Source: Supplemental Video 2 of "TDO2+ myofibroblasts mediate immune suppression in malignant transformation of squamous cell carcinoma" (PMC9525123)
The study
The authors compare normal, precancerous and cancerous human oral tissue, and test how tumour myofibroblasts with or without the tryptophan-degrading enzyme TDO2 affect T cells.

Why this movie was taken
It is one of two videos of a coculture on a 96-well imaging plate. Myofibroblasts (green, CFSE dye) came from human oral tumours and were sorted as TDO2+ or TDO2– using the surface marker MCT4. CXCR3+CD3+ T cells (blue; dye not named in the main text) were sorted from healthy donors' blood. The frames overlay the colours on a grey transmitted-light-type image. The caption does not say which myofibroblast type is shown; from the order, this second video is probably TDO2–, but this is unsure. Methods state one image every 30 min for 8 h, but the file has about 61 distinct frames, so its frame interval is uncertain. No clock is printed. Scale bar 50 µm.

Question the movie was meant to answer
How do the T cells move and position themselves relative to the myofibroblast over time?

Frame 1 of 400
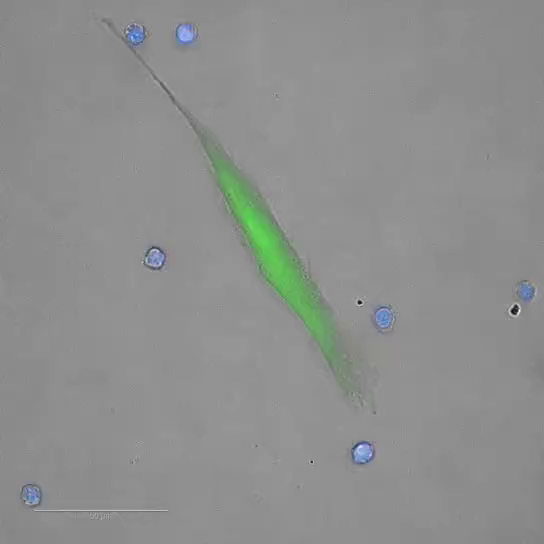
This coculture isolates one conversation in the tumour stroma: a single myofibroblast from an oral cancer, and T cells free to approach it or ignore it. Myofibroblasts are contractile, matrix-producing cells that pull on their substrate through actin stress fibres and adhesions, and they also secrete chemokines and metabolites. CXCR3 lets T cells sense CXCL9, CXCL10 and CXCL11. In other work, TDO2 converts tryptophan towards kynurenine, and this combination of depletion and product can blunt T cells. The test is whether the T cells gather at, scan or avoid this cell, which is probably, but not certainly, TDO2–.

At the start, the myofibroblast is well spread and polarised, about 180 µm long, with a thin process at one end and a broader, frayed end at the other that may be its protrusive front. CFSE, which labels protein throughout the cell, is strongest in the thick central body and fades in the thin extensions. Seven T cells, each about 8 µm across, are scattered around it, still mostly round and without an obvious leading edge or uropod, so they look unpolarised. One lies against or very near the thin process; the others stand apart. With no clustering yet, this is the baseline; the one neighbour could have settled there by chance.

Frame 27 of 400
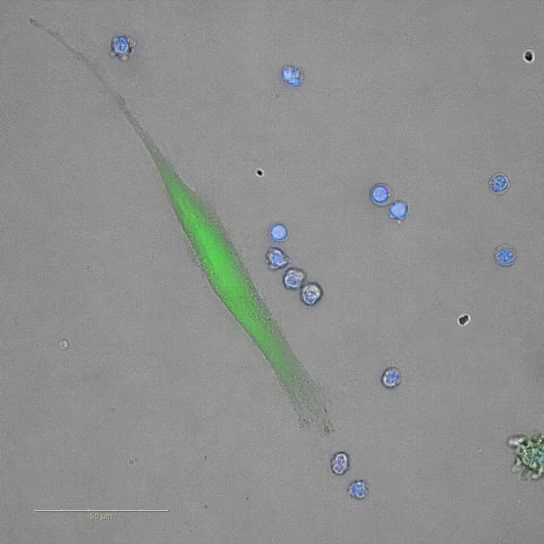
The T cells have redistributed, and most now lie on one flank of the myofibroblast without binding it. The view holds still and then changes in one step, so this is a single sampling interval and individual T cells cannot be followed across it. About 13 are now in view, up from seven, two of them on ground that a field shift of nearly 20 µm has newly exposed. Four line up beside the thick body but stay roughly 7–13 µm from its edge, while the T cell that stood on the opposite flank has gone. Chemokine sensing could bring them near, but late settling, medium drift or T cell–T cell adhesion would give the same row.

The T cell seen beside the thin process, if it is the same one, is now clear of it, so that contact was not durable. Most T cells remain round, some with lumpy edges, and none shows a clear migrating shape.

The myofibroblast keeps its polarity and has lengthened to about 190 µm, mainly through its thin process. Its body has stayed in place, moving only 2–3 µm once the field shift is allowed for. The ragged mass carrying signal from both dyes, also on newly exposed ground, could be a blebbing or dying cell, or debris.

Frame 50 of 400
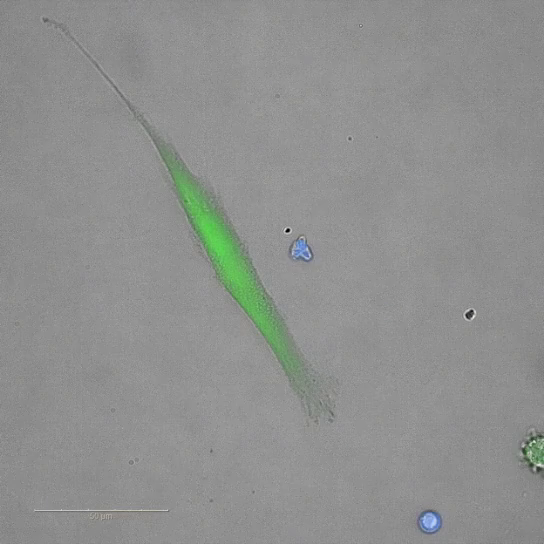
Most T cells were not held by the myofibroblast: in a single sampling step the field falls from about 13 to two, and the row beside its body breaks up. T cells can crawl out of a field this size in half an hour, if the stated interval applies. However, distant T cells and some loose particles disappear too, so medium flow lifting weakly attached cells is at least as likely. This is therefore not evidence of repulsion, and it weakens the idea that the row reflected chemokine attraction.

One T cell lies about 13 µm from the body, without contact. It is now angular with a pointed projection, which suggests cortical remodelling and possibly polarisation, though damage could look similar. The other is round and far away.

The myofibroblast stays spread and polarised, and its body keeps almost the same width and place. Its thin process is straighter, and its tip has drawn in a few micrometres after allowing for a small field shift, probably because actomyosin tension is pulling this tail taut.

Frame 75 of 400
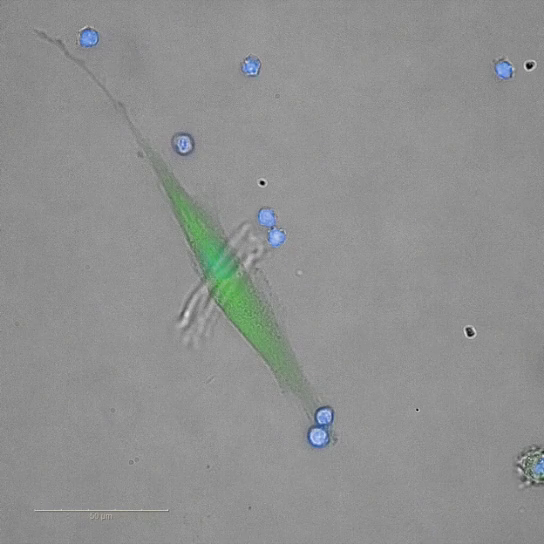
T cells re-enter the myofibroblast's neighbourhood, and two now sit against its frayed front, the clearest apparent contact so far. In one sampling step the field goes from two T cells to about eight distinct ones. Some may have crawled in, but almost all are round, without a leading edge or uropod, and loose debris has moved too, so settling or medium flow is just as likely. The front could be presenting adhesion ligands, but one frame cannot show whether the pair is bound or merely resting there.

Other T cells lie about 5 µm from the thin process and its base, and a doublet stays roughly 10 µm from the body. The blurred streaks crossing the body run for about 50 µm, far longer than a T cell, so they are probably a flake of debris floating above it. A compact patch of T-cell-channel signal appears within the body where the nucleus probably lies; it was absent before, while CFSE was brighter, so dye taken up by the myofibroblast is more likely than bleed-through, though the flake could contribute.

The myofibroblast stays attached, but its body is slightly broader and its tail wavy, so the earlier tautness has relaxed. CFSE looks dimmer, perhaps from flattening or a focus change.

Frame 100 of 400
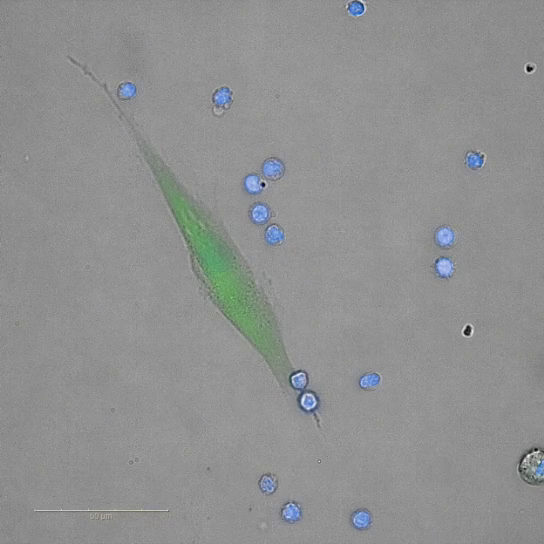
The myofibroblast is drawing in both ends, and the two T cells at its front have probably gone with it, the best evidence so far of real attachment. The cell shortens by over 20 µm, with its tail tip pulled in about 16 µm. The front recedes too, leaving a thin strand beyond the T cells that resembles a retraction fibre. Actomyosin contraction overcoming weak end adhesions would explain this.

If the pair is the same, each T cell shifted roughly 14–17 µm with the front and became more angular, as adherent cells might, though crawling or new arrivals remain possible.

T cells double to about 16, yet several loose particles barely move, so bulk flow explains this step less well; settling or migration is likelier. Four again flank the body about 10 µm away, including the probable earlier doublet, without touching it.

The T-cell-channel patch stays at the same place in the body, at about half its earlier strength, although the floating flake has gone. The signal therefore belongs to the myofibroblast, most likely to its nucleus, with dye uptake the leading explanation.

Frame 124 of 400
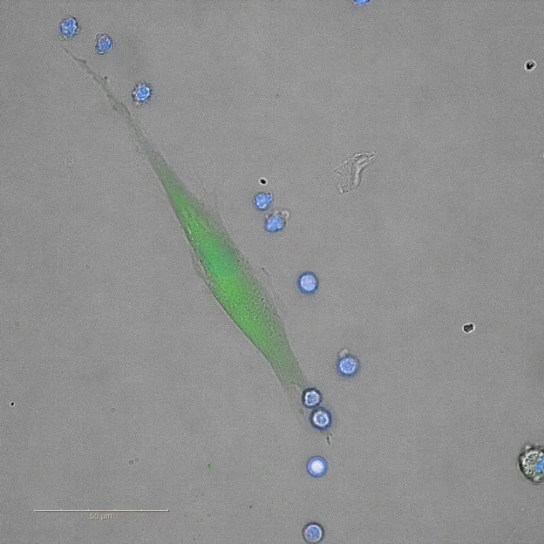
The myofibroblast is pushing its front out again, and the two T cells ride with it, strengthening the case that they are attached. In one sampling step both shift about 8 µm outward along the cell's axis, keeping their spacing, while small fixed particles stay put. The tail tip also re-extends about 3 µm, so the earlier shortening was part of a protrusion–contraction cycle, as expected of a cell with dynamic adhesions. The strand beyond the pair moves with them, so it is probably not an anchored retraction fibre, as I suggested; it may be a narrow leading process or attached material.

The other T cells rearrange: the flanking row of four breaks up, leaving a pair beside the upper body and two more spread singly toward the front; three sit near the tail, and most distant ones leave, giving about 12. One T cell has left a particle that moved only about 1 µm, which favours crawling over flow, though a new flake shows that material still drifts. The T cells beside the body remain roughly 9–13 µm from it. The attached pair looks rounder, so their angular shape was not lasting spreading.

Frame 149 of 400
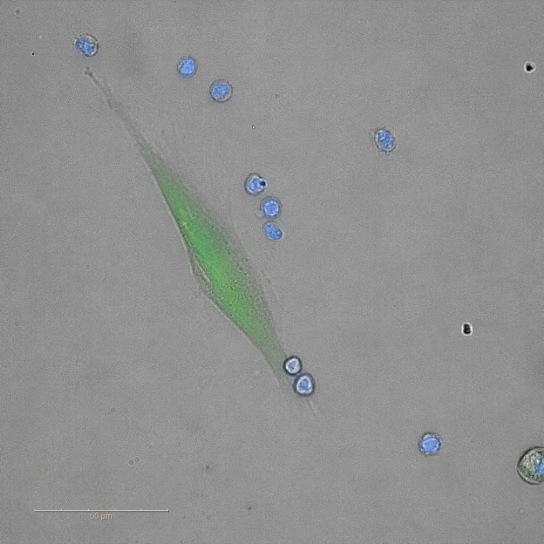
The myofibroblast contracts from both ends again, and its two front T cells are carried inward with it. In one sampling step the tail tip draws in about 11 µm and both T cells shift about 14 µm toward the body with their spacing unchanged, while fixed particles do not move. Matching the front's movement in both directions argues for attachment, directly or through membrane or matrix, rather than independent crawling. Faint fibres beyond the pair, over ground the front has just left, are probably retraction fibres still anchored by old adhesions.

The other T cells reshuffle, with about 10 now in view. Three sit on the flank, roughly 9–14 µm from the thick body, so proximity still does not become contact. One overlaps a dark particle that barely moved, which suits crawling, although the loose flake has vanished.

T-cell-channel signal over the myofibroblast's probable nucleus is down by about half but has not gone, and it has moved with the cell, which still fits dye held in the nucleus better than out-of-focus material.

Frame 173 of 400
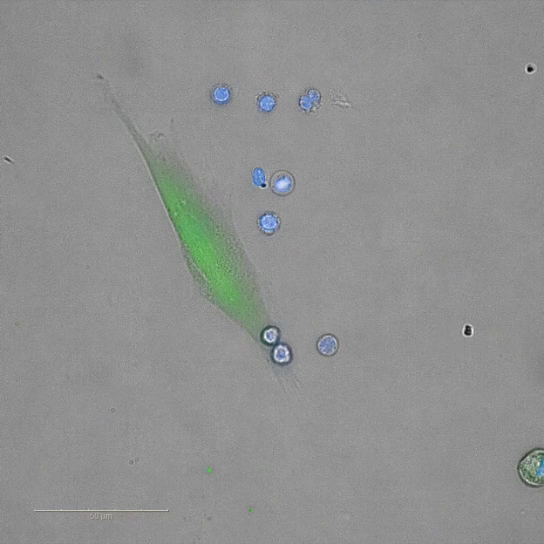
The myofibroblast keeps contracting, mostly from the end holding the two T cells. In one sampling step that end recedes about 14 µm and the thin process draws in about 5 µm, while fixed particles barely move. The pair travels with it again, spacing unchanged, so the attachment has survived two large retractions in a row. This could be actomyosin pulling harder on weakening adhesions. The repeated retreat makes my label of protrusive front doubtful: this end is now behaving more like a retracting rear. The fine fibres lie over ground just vacated, and their tips have also come inward, so any retraction fibres there release or are replaced rather than staying anchored.

Elsewhere, T cells change places but number about the same. Three flank the body, roughly 9–15 µm away, and a newcomer sits about 10 µm from the attached pair, so no new contact forms. One flank T cell is elongated, possibly polarised. A two-lobed T cell beside debris may be fragmenting or simply two overlapping cells.

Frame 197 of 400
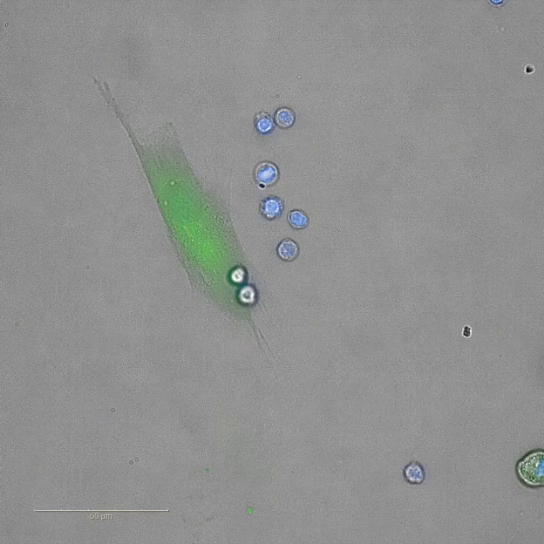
The myofibroblast appears to be reversing polarity: the former front keeps retracting while a sheet spreads beside the thin process. The body end recedes about 11 µm and its trailing fibres about 14 µm, whereas a broad, ruffled lamella now fills the base of the thin process, whose tip extends slightly. Rac-driven actin assembly there, with contraction at the opposite end, would fit this and supports dropping my protrusive-front label.

The two attached T cells travel about 25 µm, farther than the edge, and now overlie the body, spacing unchanged. They are probably on its upper surface, carried by rearward cortical flow as the cell slides beneath; crawling remains possible. Their weaker dye signal and dark rims suit a higher focal plane but do not exclude poor health.

Six other T cells line the flank, the nearest still about 11 µm away, so clustering has increased without new contact. Most are round, and lost debris keeps drift possible.

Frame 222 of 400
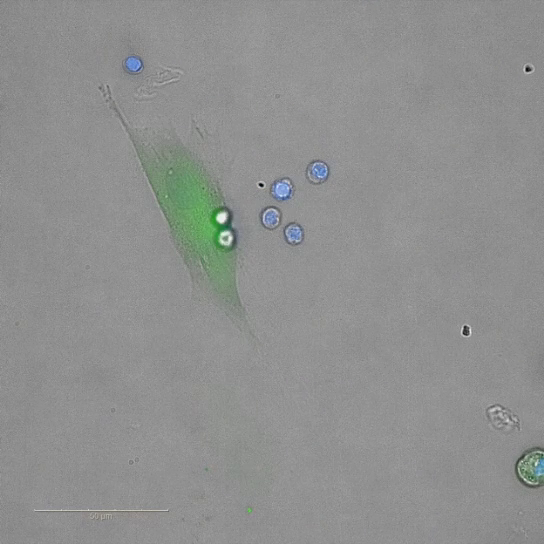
The myofibroblast now moves its two attached passengers over its own surface, not just with its edge. Both travel about 22 µm toward the nuclear region with spacing nearly unchanged, although the CFSE-bright end they left barely moves. Centripetal cortical actin flow pulling on linked membrane would explain this; joint crawling is less likely but possible. The pair is refractile with almost no T-cell dye visible. Defocus above the cell could cause that, but I cannot exclude dead cells, so attachment need not mean active T-cell engagement.

The polarity reversal I proposed has not advanced: the lamella stays spread, but the thin process draws in about 4 µm. Fine fibres beside the lamella could be a new protrusion or remnants of a retracting edge.

The flank T cells fall from six to four, the nearest about 10 µm away, and one appears near the thin process. They remain round, without new contact. New loose flakes keep drift plausible, so the shrinking cluster shows no stable recruitment.

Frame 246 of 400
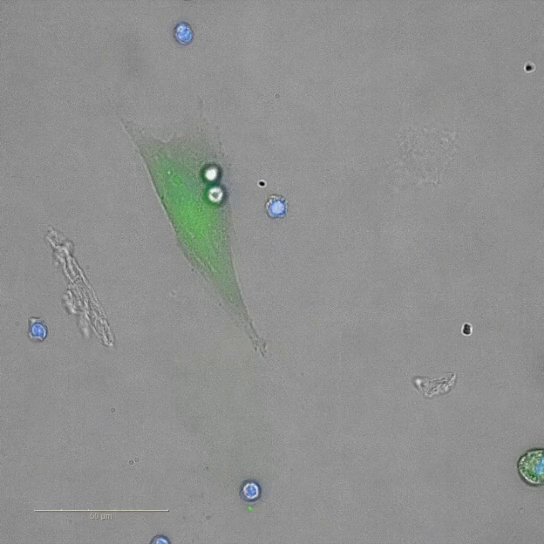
The myofibroblast is rebuilding itself as a cell with a new tail, which supports the polarity reversal I proposed. Its original thin process draws in about 14 µm beside a broad lamella, while the opposite end narrows into a straight process with a beaded tip. That tip reaches only about where the fine fibres ended before, so cytoplasm drawn taut along existing anchorage explains it as well as new extension.

The two passengers move another 16 µm toward the lamella, spacing unchanged, while the centre of the CFSE-rich body shifts by only about 1 µm. They have passed the thickest CFSE region, so simple centripetal flow, which I favoured, now fits less well; with the body nearly still, the cell sliding beneath them explains little, and membrane moving toward the lamella or crawling may contribute. They stay refractile, so their health is unresolved.

The flank group falls from four to one, about 13 µm from the body, and the field now holds only five free T cells, scattered, besides the two passengers. Large new flakes keep drift plausible, so this is loss of clustering, not proof of repulsion.

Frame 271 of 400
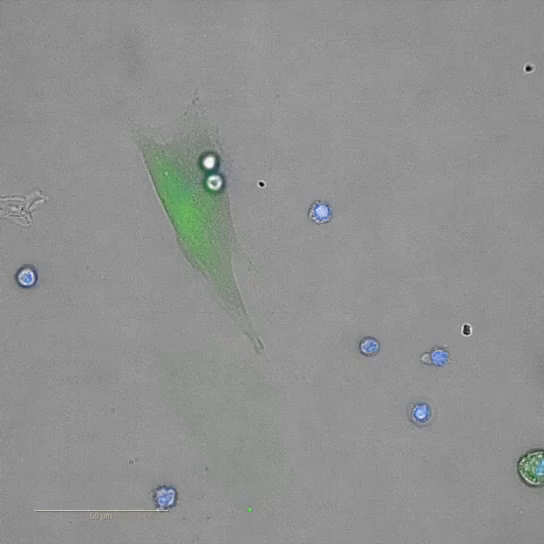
The myofibroblast is consolidating its new polarity: the lamella advances while the new tail stays anchored. The notch between the lamella's two corners fills forward by roughly 5 µm, and one corner sharpens into a beaded tip. The original thin process fades and draws in by a similar amount. The opposite tail tip moves under 1 µm, consistent with adhesions there resisting actomyosin pull. A fine projection on the body's flank could be a small protrusion or a retraction fibre.

The two passengers move only about 5 µm toward the lamella, spacing unchanged, well below their last two steps. Rearward actin flow should carry them away from an advancing edge, so this further weakens that explanation; forward membrane movement or weak crawling fits better. They remain refractile, and their health unresolved.

The other T cells now leave the myofibroblast a clear margin: the nearest of six is about 30 µm away. If it is the earlier lumpy-edged neighbour, it moved about 16 µm outward. One carries a dye-poor lobe, possibly a bleb. Flakes also shifted, so drift could explain this as well as migration.

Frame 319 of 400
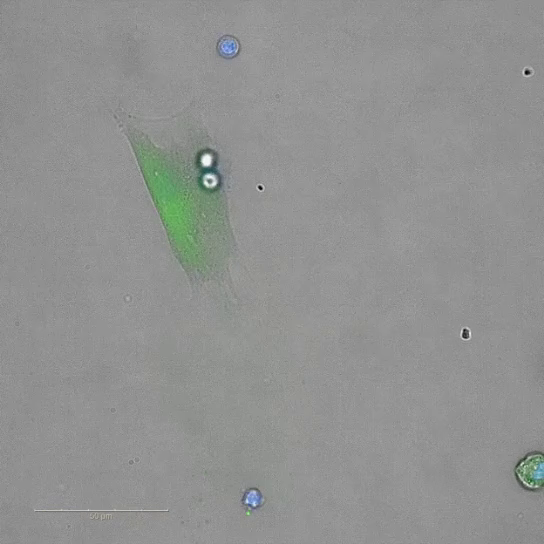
The myofibroblast completes the step its reversed polarity set up: it protrudes, then releases its rear. One corner of the lamella first spreads about 12 µm, with the edge between the corners bowed inward, as expected of contractile actin strung between adhesions. The tail tip draws in about 9 µm at first, then roughly another 11 µm, leaving a blunt end with fine fibres, probably retraction fibres. The tail adhesions I thought were resisting tension have thus given way, and the CFSE-rich body shifts about 5 µm toward the lamella.

The two passengers advance only about 2 µm, spacing unchanged, so they lag slightly behind the body and the cell may be partly sliding beneath them. No crawling of their own is needed to explain this; they remain refractile, their health unresolved.

The other T cells fall from six to three, then two, the nearer about 20 µm beyond the lamella. None makes a visible contact, but the large flake has also vanished, so drift remains possible and avoidance unproven.

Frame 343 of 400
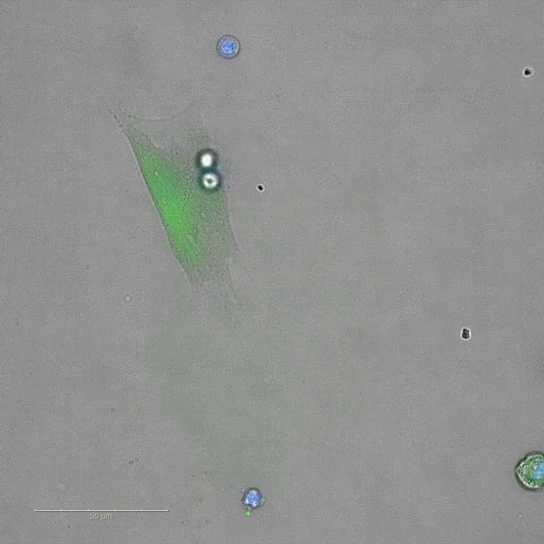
The system shows no measurable change: the myofibroblast's lamella, bowed edge and blunt rear with its fine fibres, the two passengers, and both free T cells all keep their positions and shapes. Even the loose particles, which drifted between earlier images, stay put, so this is most likely one held image rather than a cell that has stopped moving. It therefore says nothing about whether the rear has finished releasing, whether the passengers are firmly attached, or whether the free T cells are arrested.

The last readable state stands: the myofibroblast remains spread with its reversed polarity, two refractile cells of uncertain health lie over it, and neither free T cell touches it. A rounded, granular cell at the field's edge carries both dyes. It could be a rounded myofibroblast with T-cell material on or in it, or a dying cell, and a still image cannot separate these.

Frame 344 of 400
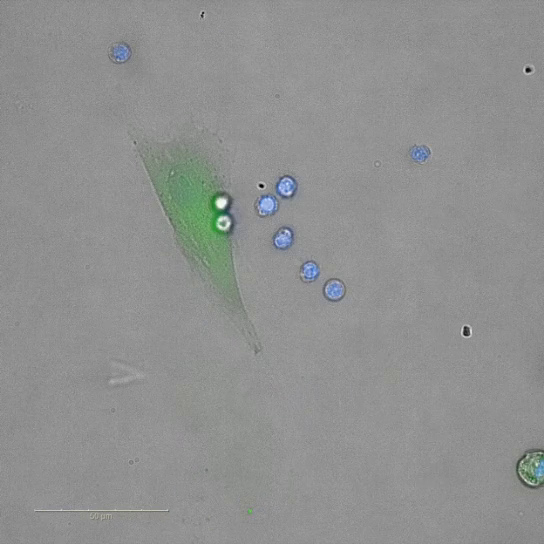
The myofibroblast switches direction again: it extends its blunt rear and withdraws its lamella, so the rear release I described as completing a step did not fix its polarity. In one sampling step the rear grows roughly 20 µm into a tapered process, while the opposite corner draws in about 9 µm and its bowed edge becomes ragged. Renewed actin-driven protrusion at one end with contraction at the other would explain this. CFSE looks dimmer and more even, probably because the body has flattened or redistributed, and the nuclear outline is now visible.

The two passengers move about 17 µm toward the regrowing process, spacing unchanged. Reversing with the cell favours mechanical coupling over independent crawling, but they remain refractile and of uncertain health.

Free T cells rise from two to seven, five on one flank, the nearest about 10 µm away without contact. Nearby small particles stay put, which favours crawling, but a new flake keeps drift or settling possible. All are roundish, so this renewed proximity is not proof of chemotaxis.

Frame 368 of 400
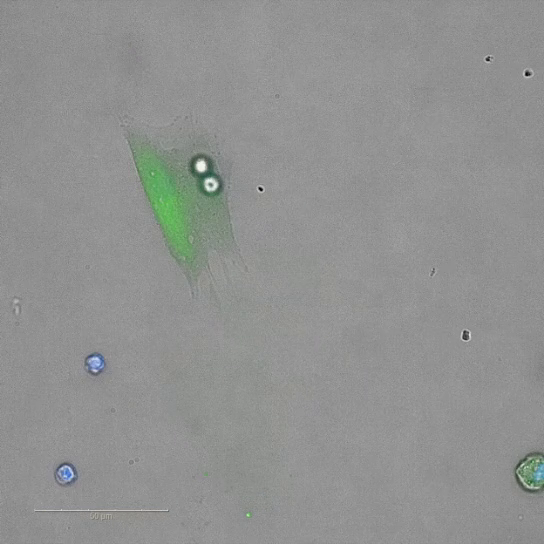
The myofibroblast undoes its last move: the regrown rear process collapses and the lamella pushes out again, so what I called a switch in direction was a brief oscillation. In one sampling step, after allowing for a small field shift, the rear draws in by 20–30 µm, leaving a ragged end with several fine fibres, probably retraction fibres. One lamella corner advances about 7 µm. CFSE, even before, now concentrates in a ridge along one edge beside a thin, dim sheet, as expected if contraction has gathered and thickened the cell body.

The two passengers travel about 16 µm back toward the lamella. Their spacing holds while the pair turns by roughly 20°, which suggests they are stuck together and carried by the cell. Their health remains unresolved.

The five flank T cells are gone. Only two free T cells remain, the nearer over 40 µm away. A small particle beside the vanished group stays put, but it may be adherent and other debris has changed, so the exit could be crawling or drift, and is not evidence of repulsion.

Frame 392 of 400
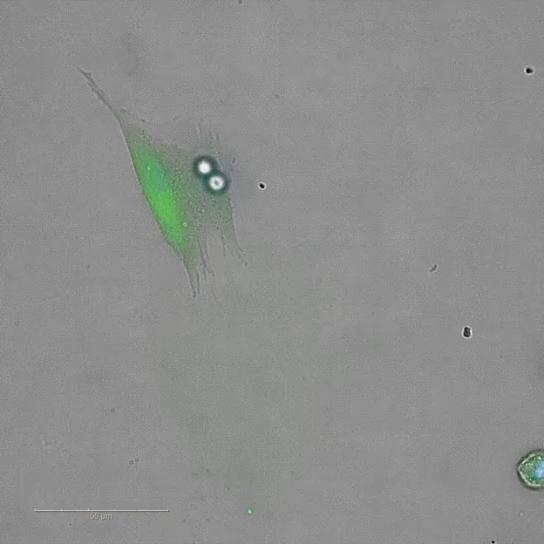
The myofibroblast narrows its protrusion to a single direction: one lamella corner shoots out a thin process about 25 µm long, allowing for a small field shift. The other corner draws back, leaving fine fibres that are probably retraction fibres. Local actin assembly at one corner with contraction at the other would explain this. The rear tips hold to within about 1 µm, so they are probably still anchored, although one long fibre has gone.

The two passengers shift only about 2 µm while the pair turns another 15° or so, consistent with a coupled doublet held on the cell. Haze of T-cell signal beside them could be defocused or shed material. T-cell-channel signal over the nuclear region, faint until now, brightens two- to threefold while keeping its place in the cell, as expected if the myofibroblast's nucleus holds some of the dye and is now thicker or in better focus.

Both free T cells have left, so none stays with this myofibroblast. Loose debris has changed too, so crawling and drift remain inseparable, and the departure does not show repulsion.

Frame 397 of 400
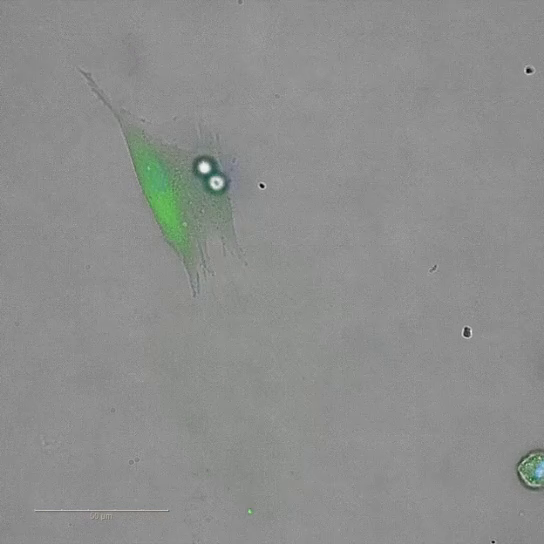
The system shows no measurable change: the myofibroblast keeps its single thin process, anchored rear tips and CFSE-rich ridge, and the two passengers hold their places on its thin sheet. Loose particles are equally still, so this is most likely the same image held on screen, not a cell that has come to rest. It cannot show whether the new process is stabilising or whether the passengers are firmly bound.

The last readable state therefore stands. Over the movie, free T cells repeatedly came within about 10 µm of this myofibroblast and left, and none is in view near it now. The only lasting association is the refractile pair, probably the two T cells that met its original front, carried along as it changed polarity. Their uncertain health means this need not be active engagement, and with drift possible and no comparison cell here, neither attraction nor exclusion is established.

